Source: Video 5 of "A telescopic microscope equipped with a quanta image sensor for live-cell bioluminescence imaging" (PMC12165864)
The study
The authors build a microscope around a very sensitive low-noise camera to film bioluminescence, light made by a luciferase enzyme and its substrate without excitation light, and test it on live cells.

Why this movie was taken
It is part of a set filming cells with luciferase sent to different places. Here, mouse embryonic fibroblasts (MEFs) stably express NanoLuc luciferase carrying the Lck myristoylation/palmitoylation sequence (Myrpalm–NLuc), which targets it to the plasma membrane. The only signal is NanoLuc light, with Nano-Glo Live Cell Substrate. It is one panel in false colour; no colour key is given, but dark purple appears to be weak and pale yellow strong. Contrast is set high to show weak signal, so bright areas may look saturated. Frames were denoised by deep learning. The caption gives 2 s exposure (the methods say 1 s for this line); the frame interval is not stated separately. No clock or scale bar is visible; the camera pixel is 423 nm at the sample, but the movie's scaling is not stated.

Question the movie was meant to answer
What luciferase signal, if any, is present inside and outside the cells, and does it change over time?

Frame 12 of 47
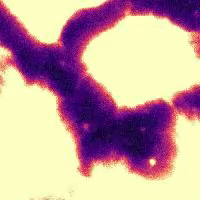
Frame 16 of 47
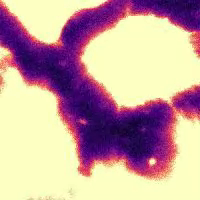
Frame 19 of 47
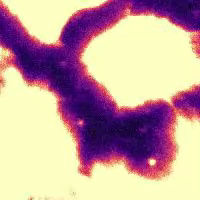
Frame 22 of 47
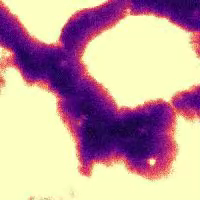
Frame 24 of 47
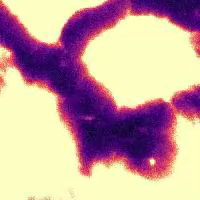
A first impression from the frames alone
The particle switches abruptly from confined movement to a directed run. Seen: from frames 12 to 21 the compact particle stays close to the margin, creeps along it, nearly pauses and turns. At frame 22 its image breaks up and from then on it heads away across the gap. Inference: the two modes suggest release of a tether, detachment from a retraction fibre or the cell coat, or capture by a current or a moving process. A uniform flow alone would not explain why it stayed for about ten frames first.

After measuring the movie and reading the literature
Glowing particle pauses, then crosses the cell gap
In one movie, a single glowing speck leaves the edge of one cell, slows, rests for about four frames in open space and then moves almost straight to the next cell; the rest is visible, its cause is untested, and the speck's "break-up" at departure is probably the denoising software blending neighbouring frames.

The limits come first. This is one particle in one movie (1 of 1 tracked), and it changes pace once. Nothing here tests why: there are no beads, no second particle, no fibre or coat label and no raw frames.

What is seen: after removing duplicates (39 unique frames of 47), the particle is far above noise and the field does not shift. It comes off the left cell by frame 9 and creeps along a smooth arc at about 2.4 px/frame. It rests only in frames 17-21, at 0.8 px/frame, about 5.5-7 µm out from the saturated cell image. It then runs at 3.5 px/frame, almost straight (0.97), to the opposite cell. The reader's ten-frame confinement is therefore mostly creep with a short rest. Movement before the rest argues against simple release from the starting cell.

The break-up at frame 22 has a dull explanation. The denoiser takes three adjacent frames and is trained to seven-frame means. At frame 22 one maximum sits at the old site and one ahead, as blending would give. A simulated three-frame mean widens a runner to sigma 2.5 px against 3.1 observed; seven frames would give 6.1. Lower flux and a wider short axis suggest some defocus too.

The same blending weakens the two-mode claim. With three-frame averaging, Brownian motion gives the pause and run together with p about 0.001, and adding steady drift gives at most 0.015. With five frames p reaches 0.050 and with seven 0.073. A correlated walk is not rejected, and the change-point alone has p 0.15 under three-frame averaging. So two modes are favoured if the kernel is near three frames, and abruptness is not established. The reader's point that uniform flow alone fits poorly has modest, kernel-dependent support. My preferred reading, at 45%, is brief lodging followed by drift plus diffusion.

One NLuc-CD63 particle in Video 6 also rests and jumps, with similarly kernel-dependent statistics; Video 2 shows the same region and adds nothing independent.

The paper already plots this track in Extended Data Fig. 8d, knot and run included; mine overlays it at scale 0.98 with 0.74 px error. Its text gives only an average speed and suggests matrix interactions. Stop-and-go vesicles on neurons and mobile and immobile vesicles in collagen are published. What remains new is a segmentation of one published trace. Raw frames, many particles and beads in the same gap would be needed to go further.

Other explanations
1. One mode of random motion, with or without weak drift, made to look persistent by the denoiser: about 30%. For: network input is three adjacent frames, trained to a seven-frame mean. Raw lag-1 velocity correlation 0.79 drops to 0.41 and then 0.05 once two drifts are removed. Not rejected with a 7-frame mean and small drift (joint p up to 0.073). Against: a 7-frame mean would smear a 3.3 px/frame runner to sigma 6.1 px; observed 3.1 px is near the 3-frame value 2.5 px, and 3-frame nulls give joint p at most 0.015. The observed width lies above the 3-frame value, so a kernel somewhat wider than three frames, or defocus, is not excluded.
2. Tether, retraction fibre or cell-coat release: about 12%. For: stop then departure. Against: the particle had already moved 13 px in one unique-frame step (frames 7-9) and crept before stopping; it stopped 5.5-7 µm out in the gap; no fibre is visible there. A dim fibre is not excluded.
3. Carriage on a thin process or nanotube too dim to see: about 10%. For: a straight run joining two cells. Against: no line along the path in the frames or the median image; about 1.5 µm/frame exceeds published surface-borne vesicle speeds (0.011-0.412 µm/s) if frames are 1-2 s.
4. Onset of bulk flow at frame 22: about 3%. Untestable here, as no second mobile particle reports flow.
5. Stage jolt: excluded by registration.

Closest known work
Nearest: PMC12165864 (source, opened): same particle and trace; it averages over pause and run. What is left as new is only the segmentation of one published trace.
PMC8275823 (opened): large astrocyte EVs on neurons show intermittent stop-and-go motion and tethered radial motion during stops; same kind of alternation, but on neurites and slower (0.011-0.412 µm/s).
PMC11526431 (opened): EVs in collagen gels form mobile and immobile populations and weak or transient binding is discussed; not one switching track.
PMC13507399 (opened): virus particles on a heparin mimic, tracks segmented into free and confined stretches; different particle and surface.
PMC9569377 (not opened, abstract): hindered diffusion by binding of signalling molecules in extracellular space.
PMC11473597 (not opened, abstract): migrasome review, background for vesicles on retraction fibres.

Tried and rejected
Stage jolt at frame 22: rejected. Noise: rejected. Confinement throughout frames 12-21: rejected, frames 12-16 are creep. Seven-frame blending as the full kernel: disfavoured by spot width but not excluded as a partial contribution. Statistically abrupt switch: not established. Static spots as brightness control: two too faint to decide; the bright one is saturated though constant at 121-123. Second mobile particle in the main movie: none convincing. Video 6 as strong replication: not accepted. Its rests are 0.7-0.9 px/frame (frames 1-7, 10-19) and its jump 3.7 px/frame (21-28), joint p 0.0007-0.007 with 3-frame averaging but up to 0.049 with 7-frame; its run alone is unremarkable (p 0.10 or more). My track there was not matched to the paper's panel f, and it is unreliable after frame 41. Video 7 transient count was dominated by early fading, so uninformative. Searches on convection and filopodial surfing gave no close match.

